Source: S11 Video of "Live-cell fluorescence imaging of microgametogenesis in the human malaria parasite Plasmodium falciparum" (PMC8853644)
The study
The authors develop a live widefield fluorescence workflow, using commercial dyes, to follow male gametocytes of P. falciparum (NF54 strain, cultured in human red blood cells) as they form male gametes, and use it to test inhibitors.

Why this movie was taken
It is one of several recordings of the late stage, exflagellation, the stage at which male gametes leave the parent cell, about 15 min after activation. No inhibitor is mentioned for this movie. Gametocytes were activated in ookinete medium at room temperature. Magenta is SiR-tubulin, a live dye that binds microtubules, including those of the axonemes (the microtubule cores of the gamete flagella); no red blood cell membrane or DNA channel is shown. Single panel, one optical plane (2D), so anything moving out of focus dims or disappears. 100x oil objective; 183 frames taken with no delay between them. The frame interval is not stated for this movie, and no clock or scale bar is visible.

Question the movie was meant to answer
How are the labelled microtubule structures arranged during this stage, and how do their shape and position change over time?

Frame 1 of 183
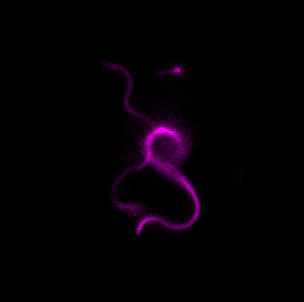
The activated male gametocyte is caught in mid-exflagellation, with some of its axonemes already projecting outside and others apparently still wrapped inside the parent cell. In *P. falciparum* a drop in temperature and the chemistry of the medium trigger the male gametocyte to replicate its genome three times and assemble eight axonemes in its cytoplasm, all within about 15 minutes. The cell also escapes its red blood cell. The axonemes then begin dynein-driven beating and push outward, each normally drawing a nucleus and a sleeve of plasma membrane with it to make a slender gamete. In *P. berghei* the basal body protrudes first (PMC10719364), so the free end of each flagellum is probably its basal-body end, the reverse of a sperm tail.

SiR-tubulin reports microtubules only, so this movie can follow axoneme arrangement and motion but not DNA inheritance or host membrane rupture.

Here the rounded cell body holds a curved tubulin band around its edge, brightest on one side, where several coiled axonemes probably lie together. At least three processes extend from it: a long, strongly labelled one with a broad base, which may hold more than one axoneme or be partly defocused, and two fainter ones, one nearest the bright rim and one rooted beside the strongly labelled process. Their smooth bends fit flagellar waves, though one frame cannot show beating. A separate short piece beyond the body could be a released gamete or an out-of-plane part of an attached one.

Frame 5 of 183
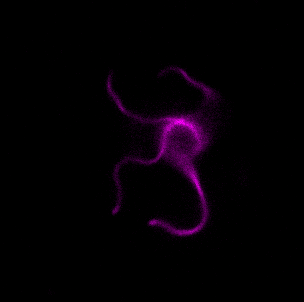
The axonemes are now clearly beating, which the first frame could not show. The thin flagellum nearest the band's brightest part reshapes its bends from frame to frame, and at one point a bend seems to move outward toward the free end, as dynein-driven sliding can produce. With the frame interval unknown, frequency remains uncertain, and so does wave direction from so few frames. The thin flagellum rooted beside the strongly labelled process swings its blurred outer part into the focal plane, so its apparent lengthening is not growth. The thick process keeps one broad bend and changes more slowly, possibly because several axonemes are bundled or something restrains it.

The cell body shifts and its attached flagella move with it, so their beating is probably tugging it. Both thin flagella run into the rim's tubulin band, supporting the idea that their axonemes continue inside the cell. The separate piece now shows a longer stretch, with haze leading toward the body, making another attached flagellum more likely than a released gamete. No detachment is visible.

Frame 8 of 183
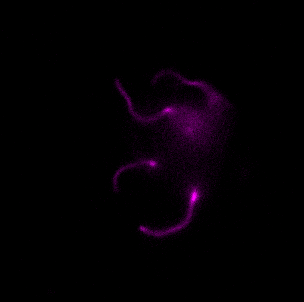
The gametocyte still holds at least four beating flagella. The one that had looked separate is briefly traceable along its length into the bright rim of the body, so it is attached, which settles the earlier doubt about a released gamete. Up to four more axonemes could still be coiled inside or lie out of plane.

The cell body and its tubulin band then leave the focal plane within about two frames, becoming diffuse haze. This is too fast and uniform for axoneme disassembly; the body was probably tilted or lifted by its flagella, although a focus change would look similar. The other three flagella, which now seem cut off, end in bright spots facing the body, probably where each axoneme turns steeply along the viewing axis toward it, stacking its signal. That fits continued attachment better than simultaneous release.

Beating continues: the flagellum nearest the brightest rim deepens the bend closest to the body, while the strongly labelled one opens its hook into a shallower arc.

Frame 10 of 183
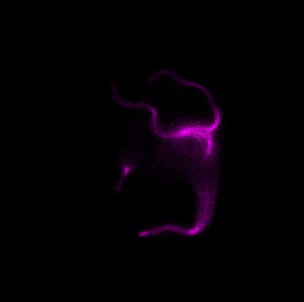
The beating flagella stay attached and send bends outward along their length, while the cell body swings back into the focal plane. On the flagellum nearest the bright rim, a crest and trough both shift toward the free end over two frames as a sharp new bend follows close to the body. This is the clearest sign so far of waves running from the body outward. Most flagella send waves away from the basal body (PMC9536576), so this direction sits oddly with a basal body that leads the way out; SiR-tubulin cannot tell the two ends apart.

The tubulin band sharpens again, so its loss was indeed displacement. The flagellum rooted beside the strongly labelled one (the fourth, from here on) shrinks to a spot as the band returns, while the one that once looked separate (the second thin flagellum) stays sharp along its length. Such opposite focus changes fit tilting or local 3D bending better than a focus change alone. The flagellum nearest the rim and the second thin flagellum now run into opposite ends of the band, where axonemes probably overlap. A short branch descends toward the strongly labelled flagellum, whose blurred shaft rises toward it, further supporting attachment.

That flagellum turns from an arc into a flatter, slightly S-shaped path, so my earlier suggestion that it is restrained looks weaker. No release is visible.

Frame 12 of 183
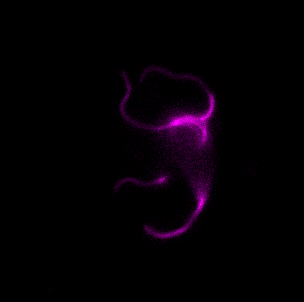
The gametocyte rocks as its four flagella beat, and for one frame nearly the whole cell lies in focus, confirming that all four still attach to one compact body. The fourth flagellum roots at the corner opposite the tubulin band, and the strongly labelled one roots below the band's short branch. By the current frame that side of the body has left focus while the band stays sharp, so the cell probably tilts. Both flagella end in bright spots again just after being traced to the body, supporting steep turns out of plane rather than release.

On the flagellum nearest the bright rim, the crest travels to near the free end and the sharp bend close to the body widens into a broad arc behind it, extending the outward-running wave. The strongly labelled flagellum relaxes from an S into a hook. In focus, its shaft is nearly as slender as the others, so its broad base was mostly defocus, though its brightness leaves a bundle possible.

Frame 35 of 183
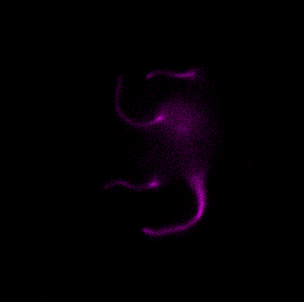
The gametocyte keeps all four flagella beating but releases none and shows no fifth. Midway, all four again trace to one compact body. The tubulin band keeps its curved outline and short branch whenever it is sharp, so axonemes probably still held inside have not visibly emerged. The body then blurs, returns, and finally fades to haze with several flagella ending in bright spots beside it. This repeats the earlier rocking, so the apparent shortening of the second thin flagellum is probably its inner half leaving the plane.

The flagellum nearest the bright rim switches between a C-shaped arc and an S as bends run outward along it, roughly one every ten frames. Early in the interval the strongly labelled one repeats its shape about every three frames, so each axoneme keeps its own rhythm. Yet the tips of these two and of the second thin flagellum barely move, whereas free tips would usually swing widely. They may be stuck to the coverslip or to unlabelled red cells, which *P. falciparum* gametes bind through the surface protein Pfs230 (PMC13196769). Beating against such anchors could rock the body without freeing the gametes.

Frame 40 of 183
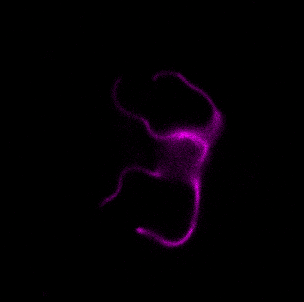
The gametocyte body swings back into the focal plane in a single frame after several frames as haze, with all four flagella retained. The outer parts of the flagellum nearest the bright rim, the second thin flagellum and the strongly labelled one stay sharp throughout. A focus change alone would have blurred them too, so the body probably moves toward and away from a plane where these tips are held, which strengthens the anchoring idea. The second thin flagellum had dwindled to a stub ending in a bright spot and is now traceable to the body, so its shortening was an out-of-plane bend.

The fourth flagellum behaves differently: bends travel from near the body toward its tip, which then swings away, so it is probably unanchored. Meanwhile the flagellum nearest the rim turns from a C into an S with a sharp bend close to the body. The tubulin band keeps its curved outline, and no fifth axoneme emerges.

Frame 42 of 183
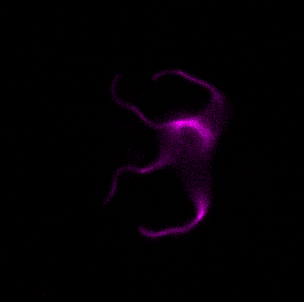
The gametocyte body shifts away from the strongly labelled flagellum and toward the flagellum nearest the rim and the second thin one on the other side, and it tilts as it goes. The top of the tubulin band stays sharp, while its short branch and the root of the strongly labelled flagellum fade to haze. That flagellum again ends in a bright spot facing the body only two frames after being traced to it, so it has bent out of plane and not detached.

Bends travel outward on at least three flagella: the sharp bend nearest the bright rim moves toward the free end and softens, the fourth flagellum's wave advances, and the strongly labelled flagellum's trough shifts close to its tip while a tighter corner forms behind it. Its tip and those of the two flagella at the rim hardly move as the body is displaced, which fits anchoring. The fourth tip also moves little here, so my view that it is free remains tentative. Uneven pushing and pulling against the anchors probably moves the body. No fifth flagellum emerges.

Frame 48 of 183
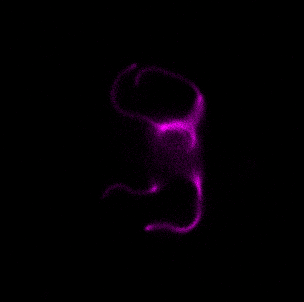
The gametocyte's strongly labelled flagellum now shows a repeating beat. Its inner half fades until only a short outer stretch ending in a bright spot is left, it reappears in focus along its whole length as a hook, then flattens and loses its inner half again about four frames later. The short branch of the tubulin band blurs and sharpens at nearly the same times, so this flagellum probably helps drive the body's rocking. The true period stays uncertain, because so few frames sample each cycle and the frame interval is unknown.

The flagellum nearest the bright rim holds its end almost still, then within two frames extends and curls it toward the second thin flagellum, relaxing from an S to a C. It may have broken an attachment, or a hidden distal part may have entered focus, so its anchoring is now doubtful. Conversely, the fourth flagellum reshapes its bends around a nearly stationary tip, weakening my view that it is free.

The body drifts sideways with its axonemes, and no gamete is released.

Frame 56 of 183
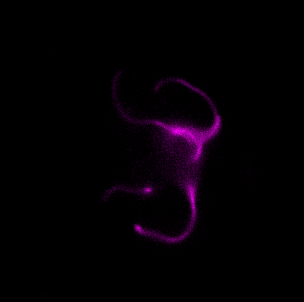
The gametocyte completes another rocking cycle, and the tilt now has a direction. As the inner half of the second thin flagellum leaves the focal plane and its outer stub ends in a bright spot, the fourth flagellum, on the opposite corner of the body, lengthens toward the cell. The tubulin band blurs, then all this reverses: the second flagellum is traceable again while the fourth shrinks to a stub. This seesaw fits body tilt better than a focus change, and neither flagellum has detached.

The strongly labelled flagellum keeps its hook throughout, so the four-frame repeat I described does not persist, and rocking probably does not depend on that cycle. The flagellum nearest the bright rim stays in a C in every frame, with no wave running along it, so it is paused or restrained.

The body shifts toward the strongly labelled flagellum and its band rotates. Band, short branch and second flagellum now meet in a sharp Y, probably where axonemes diverge. No fifth flagellum emerges.

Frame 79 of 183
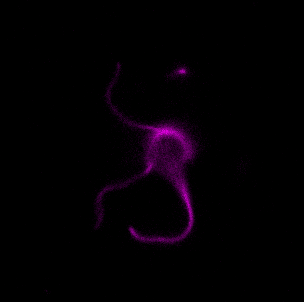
The gametocyte rolls back into the orientation it had when the movie opened, without clearly releasing a gamete. The swing takes a single frame: the second thin flagellum goes from fully in focus to a bright-ended stub, and at the same step the fourth goes from a stub to its full length, traceable to its root. By the end the second is a lone bright spot trailing haze. Either it has bent out of plane, as before, or it has detached; only its return would decide. The body has shifted away from it toward the fourth flagellum, which stretches far outward.

The sharp Y is lost and the tubulin band appears as an open ring, as in the first frames, so it is a view and not new assembly. In *P. berghei* the axonemes coil around the nucleus in such a band (PMC10719364), and the dim centre here may be the nucleus.

Earlier in the interval the fourth flagellum reached the body, shrank to a stub and returned while the second stayed sharp, so local bending adds to the seesaw. The flagellum nearest the bright rim sends two more bends outward, so its pause was brief. The strongly labelled one keeps its hook and nearly fixed tip and changes about a quarter as much per frame as before, so its beat is already fading.

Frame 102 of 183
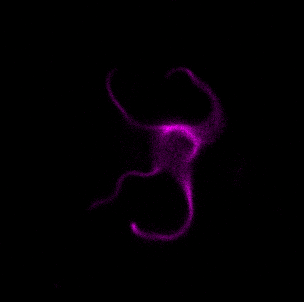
The gametocyte still holds all four flagella. The second thin flagellum, reduced to a lone bright spot for much of this interval, reappears as a long arc whose blurred inner part runs back to the corner of the tubulin band. That rules out the detachment I left open. It then fades to a spot and returns once more, while its tip barely moves, so it is probably tethered at the tip and bending out of plane near the body.

The open ring lasts while this flagellum is hidden. When it returns, the ring's opposite side dims and the band becomes an arc again. This reversible change supports body tilt over microtubule assembly or loss. The body also shifts toward the second flagellum.

The fourth flagellum is now the most active. While the body shows its ring, this flagellum throws its outer half and tip widely from one frame to the next, so the tip is clearly free; then the tip settles and the bends are remade nearer the body, briefly leaving a bright spot there. The strongly labelled one holds its hook and nearly fixed tip, and it and the second thin flagellum reshape little. No fifth axoneme emerges, so beating continues unevenly here without visible progress toward release.

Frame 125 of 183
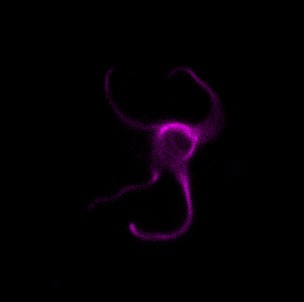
The gametocyte has settled into a nearly fixed position and its beating has slowed sharply, with its body in or near focus throughout and all four flagella still attached. Each flagellum now changes less from frame to frame than in the previous interval, the fourth less than a third as much. The visible ends of all four stay almost still, including the fourth, whose tip swung freely earlier. That flagellum may therefore have stuck, leaving the body suspended between four tethers that largely balance one another. The still ends could instead be where flagella leave the plane.

What beating remains is clearest in the fourth flagellum, which alternates between deep bends and a flatter path. When flat, it spans much the same distance with less visible length and forms a bright spot at the body, so the missing length probably bends steeply out of plane there. The second thin flagellum's inner part fades and returns while the band stays sharp, again favouring local bending over whole-body tilt. The flagellum nearest the bright rim passes one small bend off its free end and relaxes into a C, and the strongly labelled one keeps its hook. The band's stable arc and the absence of a fifth flagellum suggest release has stalled, though dynein motors still work at least in the fourth flagellum.

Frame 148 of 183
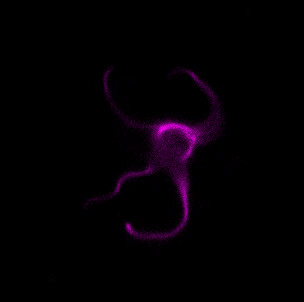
The gametocyte's flagella now lose most of the beating they had left, with none released. Early in the interval, the fourth flagellum still rebuilds its flat, spot-ended path into a deep double bend, while the flagellum nearest the bright rim briefly straightens into a shallow S and returns to a C. The strongly labelled hook also makes one small shift. After that the rim, second and strongly labelled flagella nearly freeze, and the fourth only flattens and deepens its double bend slowly. Aliasing cannot easily hide beating in all four at once, since successive frames caught reshaping earlier.

The flagella stop while bent, including the strongly labelled one in its hook. In sperm axonemes deprived of ATP, dynein can lock in rigor and preserve bends, so ATP depletion is one plausible cause; *P. berghei* male gametes depend on glycolysis for their beat (PMC4150949). Light damage from continuous imaging, or tethers holding the shapes, are others. Three sister recordings of exflagellation also slow as imaging goes on, so the cause may be shared by all these cells. The tubulin band keeps its arc, so axonemes probably still held inside remain unreleased, and the microtubules persist even as motion fades.

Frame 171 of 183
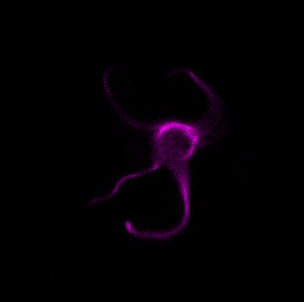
The gametocyte's fourth flagellum still moves while the other three stay almost frozen, so beating has faded unevenly and has not stopped everywhere. Its inner half sinks out of the focal plane until only haze links it to the body, then returns and flattens into a shallower, sharply focused path reaching the cell's corner, while its tip barely shifts. The tubulin band and strongly labelled hook stay sharp throughout, so this is local bending and not whole-body tilt.

That weakens my suggestion that dynein is locked in rigor in all four: this axoneme must at least remain flexible. The excursion spans many frames, and no wave can be followed to the tip, unlike the earlier crests that advanced within a frame or two. Weak residual dynein activity is probable, though passive drift of a slack, tethered flagellum could look similar. The body holds its place, no fifth axoneme emerges, and no gamete detaches, so release remains stalled.

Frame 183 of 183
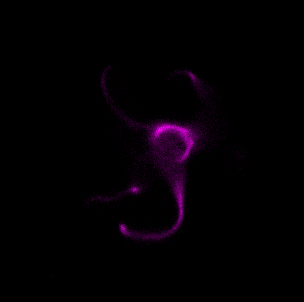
The gametocyte ends the recording with its fourth flagellum bending out of the focal plane and no confirmed gamete release. The bright spot at that flagellum's inner end moves steadily away from the body, then jumps further near the end, while its double bend flattens and its tip barely shifts. A released gamete would probably carry its tip along, and similar episodes reversed earlier, so the missing inner half most likely arches above or below the plane. The movie stops before its return could prove this.

The second thin flagellum, nearly frozen until now, also loses focus toward the body. The body and the strongly labelled hook drift toward the fourth flagellum; the hook keeps its shape but its tip moves too, which weakens the case for firm anchoring there, while the ends of the second and fourth flagella stay in place. These slow changes fit weak dynein activity or slack flagella relaxing as the body drifts. The tubulin band persists and no fifth flagellum emerges, so exflagellation appears stalled.

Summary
A male gametocyte of *P. falciparum* is known to build eight axonemes in its cytoplasm after activation; dynein-driven beating then carries them out as gametes. This movie starts with exflagellation already under way, and frame numbers are its only clock. From frame 1 the cell carried several projecting flagella, and by frame 12 four could be traced to one compact body, with a curved tubulin band at its rim that probably holds further axonemes. Through about frame 56 the flagella beat vigorously: bends travelled outward from the body to the free end (frames 8-12, 40-42) while the body rocked and tilted. The band looked like an open ring in frames 1-4 and again around frames 79-93, when the body rolled back, and was an arc by frame 102. Beating then faded one flagellum at a time: the strongly labelled one after about frame 56, the second thin one after about 79, the other two after about 102. The fourth flagellum still flexed slowly to the end. No gamete visibly detached and no fifth flagellum emerged, so exflagellation appears stalled.

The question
The movie answers this partly. Labelled microtubules form a curved band around the cell rim, with four flagella rooted around the body (frames 11, 20, 40). Flagella switch between C-, S- and hook-shaped bends. Early waves on the flagellum nearest the bright rim came about every ten frames, and the strongly labelled one repeated about every three frames (frames 9-24). Tips often stay nearly still while the body rocks, except the fourth, which swung freely in frames 79-93 and then settled. Frame-to-frame change falls about tenfold between the first twenty frames and frame 120. Apparent shortening and bright inner ends are mostly out-of-plane bends, because flagella later traced back to the body (second thin flagellum, frames 79-102). One optical plane and no time scale leave axoneme number, 3D path, true beat frequency and the fourth flagellum's final attachment (frame 183) unresolved.

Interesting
First, beating fades flagellum by flagellum while the axonemes persist (frames 56-183). This could mean ATP depletion, light damage or mechanical restraint. Three sister recordings (S10, S12, S13) also slow, which favours a shared cause such as light or energy supply over a defect of this cell. I am confident of the slowing but unsure of its cause. Varying light dose and frame rate, with an ATP sensor or added glucose, would help separate these.

Second, several tips stay nearly fixed while the body moves, suggesting adhesion to glass or unlabelled red cells. Confidence is moderate, since the nearest-rim flagellum, the fourth and finally the hook shifted their ends. Imaging a red cell membrane dye or brightfield, on passivated glass or without red cells, would test it.

Third, waves run from the body outward, yet in *P. berghei* the basal body emerges first (PMC10719364), so these waves may run toward the basal body, opposite to most flagella (PMC9536576). The direction of travel is well supported; which end is which is not, because SiR-tubulin does not mark it. A basal body marker would decide.

Fourth, the rim band persists with only four flagella outside, so axonemes may be retained by failed emergence or residual membrane. Confidence is low to moderate: the band may include the inner parts of emerged flagella, and others may lie out of plane. Fast 3D imaging with membrane and DNA dyes, or expansion microscopy of the same cell, could count axonemes and show what holds them.

